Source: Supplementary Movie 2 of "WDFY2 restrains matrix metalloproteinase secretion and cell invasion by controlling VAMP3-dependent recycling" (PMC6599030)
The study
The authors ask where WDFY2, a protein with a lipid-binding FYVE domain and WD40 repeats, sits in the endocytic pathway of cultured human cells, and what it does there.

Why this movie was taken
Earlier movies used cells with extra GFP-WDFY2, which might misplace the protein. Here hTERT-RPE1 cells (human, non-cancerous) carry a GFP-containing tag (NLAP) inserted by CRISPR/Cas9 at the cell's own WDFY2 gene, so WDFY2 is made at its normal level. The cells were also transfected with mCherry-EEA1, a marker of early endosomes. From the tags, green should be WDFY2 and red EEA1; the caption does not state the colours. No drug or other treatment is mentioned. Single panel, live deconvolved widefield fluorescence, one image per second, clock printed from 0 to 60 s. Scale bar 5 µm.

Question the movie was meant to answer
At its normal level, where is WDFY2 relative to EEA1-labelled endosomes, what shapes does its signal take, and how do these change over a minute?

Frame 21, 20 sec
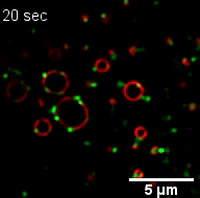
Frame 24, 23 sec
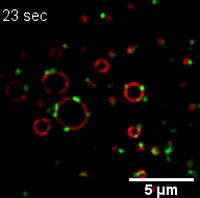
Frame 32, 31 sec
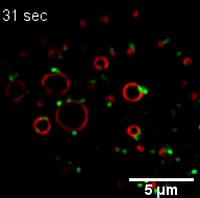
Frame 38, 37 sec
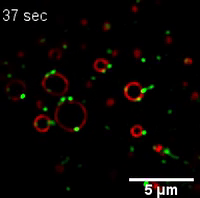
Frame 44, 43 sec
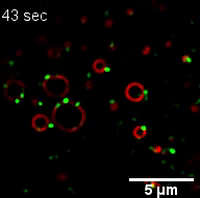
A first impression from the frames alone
WDFY2 sites come in two states, patches sharing membrane with EEA1 and bright knobs where EEA1 is weak, with a possible ordered passage from one to the other. Seen: on one vacuole, a patch overlapping EEA1 and a knob nearly free of EEA1 are present together (37 s and 60 s). The flank site begins as an overlapping patch (20 s), becomes a partly overlapping crescent (27 s), then a knob (31-32 s) that sends out a rod (32, 37, 41 s). The EEA1 ring looks interrupted where some knobs or rods meet it, for example the small ring at 48-49 s and the isolated ring near 58-60 s. Known: both proteins have PI3P-binding FYVE domains, and EEA1 also needs Rab5. Inference: a site may recruit WDFY2 first, then lose EEA1 as the membrane becomes a tubule neck, giving an optical readout of domain maturation. Overlap could instead be a domain seen face-on, and knobs could simply be displaced outward from the rim.

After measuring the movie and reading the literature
WDFY2 knobs often sit in EEA1-poor spots
In one cell, bright WDFY2 spots sat where the marker EEA1 was thinner on most rings measured, as the paper already says, but patches and knobs formed a continuum and showed no fixed order from one to the other.

Endosomes sort cargo by drawing tubules from small patches of membrane. In this movie of one cell, WDFY2 at its normal level appears as spots and rods on rings of EEA1. The first reader proposed two kinds of site, patches sharing membrane with EEA1 and knobs lacking it, and a passage from one to the other.

The tests that the passage needs came out against it. Over 26 tracked sites, patch-to-knob switches number 20 and the reverse 21. Of 9-10 sites seen to appear, EEA1 fell afterwards in 2 and rose in 3. The flagship flank site does lose EEA1 soon after appearing, but it is a knob by frames 24-26, and the 27 s crescent arises when a second patch joins it. A loss finished within a frame or two of arrival would be missed. Two discrete states also fail: EEA1 at sites forms one broad hump, and falls smoothly as WDFY2 lies further outside the rim.

The thinning itself is real but not universal. EEA1 is below 0.9 of the ring median at 17 of 26 sites. The dip is deeper than every rigid rotation of the green signal on 3 of 6 rings, borderline on one, unclear on one and absent on the upper ring. Encoding synthetic intact rings with green knobs raised red at the knob and never produced a gap, so compression does not explain it; it does exaggerate yellow. Gaps also occur without a knob: on the small ring only 22 of 45 gap frames had one nearby, against 43 of 43 on the vacuole, so tilt and focus remain partial rivals.

What is seen is co-location of WDFY2 with weak EEA1. That each site is a tubule base, or that curvature excludes EEA1, is untested here.

The paper already reports EEA1-negative WDFY2 subdomains and tubules from WDFY2-rich domains. Fig. 2d shows this vacuole with channels separated; the red dips look modest. Supplementary Fig. 2 shows no EEA1. Elsewhere, SNX-3 opposes EEA1 while promoting tubules, and PI3P subdomains seed tubules on macropinosomes. What is left over is a per-site measure and a negative result on order.

On two rings a gap showed with almost no green on it while the knob lay nearby, but EEA1 was already low before arrival at only 2 of 9 new sites, so a gap-first order is unlikely. No other movie opened carries EEA1. Raw volumetric data with endogenous EEA1 would settle it.

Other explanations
1. Ordered maturation (WDFY2 first, EEA1 lost later): about 5% as a rule. For: 1 vacuole flank site falls 1.16 before arrival to 0.89, 0.80, 0.72; before arrival EEA1 was normal (>=0.85) at 7 of 9 new sites. Against: only 2 of 9-10 onsets fall further; 20 v 21 switches; strongest negative correlation at zero lag on 1 ring, red first by 1-4 s on 4, green first by 2 s on 1. A loss completed within one or two frames of arrival cannot be excluded at 1 s sampling.
2. Two discrete states: about 5%. Against: one-component fit. Blur could hide two states.
3. Knobs merely displaced outward over an intact rim: about 10% as the whole explanation. For: vacuole knobs lie 1.4-1.9 px (0.11-0.14 um) outward in all quadrants; 36 of 110 displaced site-frames keep EEA1 >0.9. Against: rim EEA1 itself dips on most rings.
4. Tilt, focus or deconvolution making rim gaps: about 10% as the main cause. For: 17% of WDFY2-free positions also fall below 0.75, and 23 of 45 small-ring gap frames have no knob nearby. Against: location at WDFY2 on the vacuole in 43 of 43 gap frames.
5. Codec or channel bleed making the gaps: under 3%.

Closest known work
Nearest, PMC6599030 (source; passages and figures opened): same cells and tags, already states EEA1-negative WDFY2 subdomains and WDFY2-rich tubulating domains. Left over here: EEA1 depth per site (17 of 26) and the absence of patch-to-knob order.
PMC8325962 (passages opened): JIP4/Phafin2 at tubulating subdomains of macropinosomes in RPE1 cells with a WDFY2-FYVE probe; no EEA1 sequence in passages read.
PMC8219167 (passages opened): SNX-3 promotes recycling tubules and competes with EEA1 for early endosomes, in worm and HeLa; different protein, no WDFY2.
PMC9274145 (passages opened): actin factors timed at the bud neck through fission; no WDFY2.
PMC10397212 (passages opened): EEA1 clusters and whole-endosome conversion, not tubule sites.
PMC3380866, PMC6028553 (abstracts only): WASH and HRS endosome domains.

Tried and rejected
Codec gap: coding raises red at knobs. Bleed: 193 isolated green spots, red about 21, maximum 55. Channel shift: vacuole offsets outward in all four quadrants. First-three v last-three frames over 26 tracks: EEA1 rose 0.79 to 1.04, p = 0.007, opposite to the proposal; not relied on, because it includes the unevenly labelled large and upper rings and the 9-10 onsets on even rings show no change. Zero-lag correlation beats the most extreme rotation on 4 of 6 rings (vacuole, small, large, upper) although the upper ring shows no net dip; treated as inconsistent and not used for that ring. Bleaching or dispersal: frame means fall 10.25 to 8.10 red and 12.0 to 5.4 green, so EEA1 was normalised per frame. The largest ring is oval and early fits are imperfect.

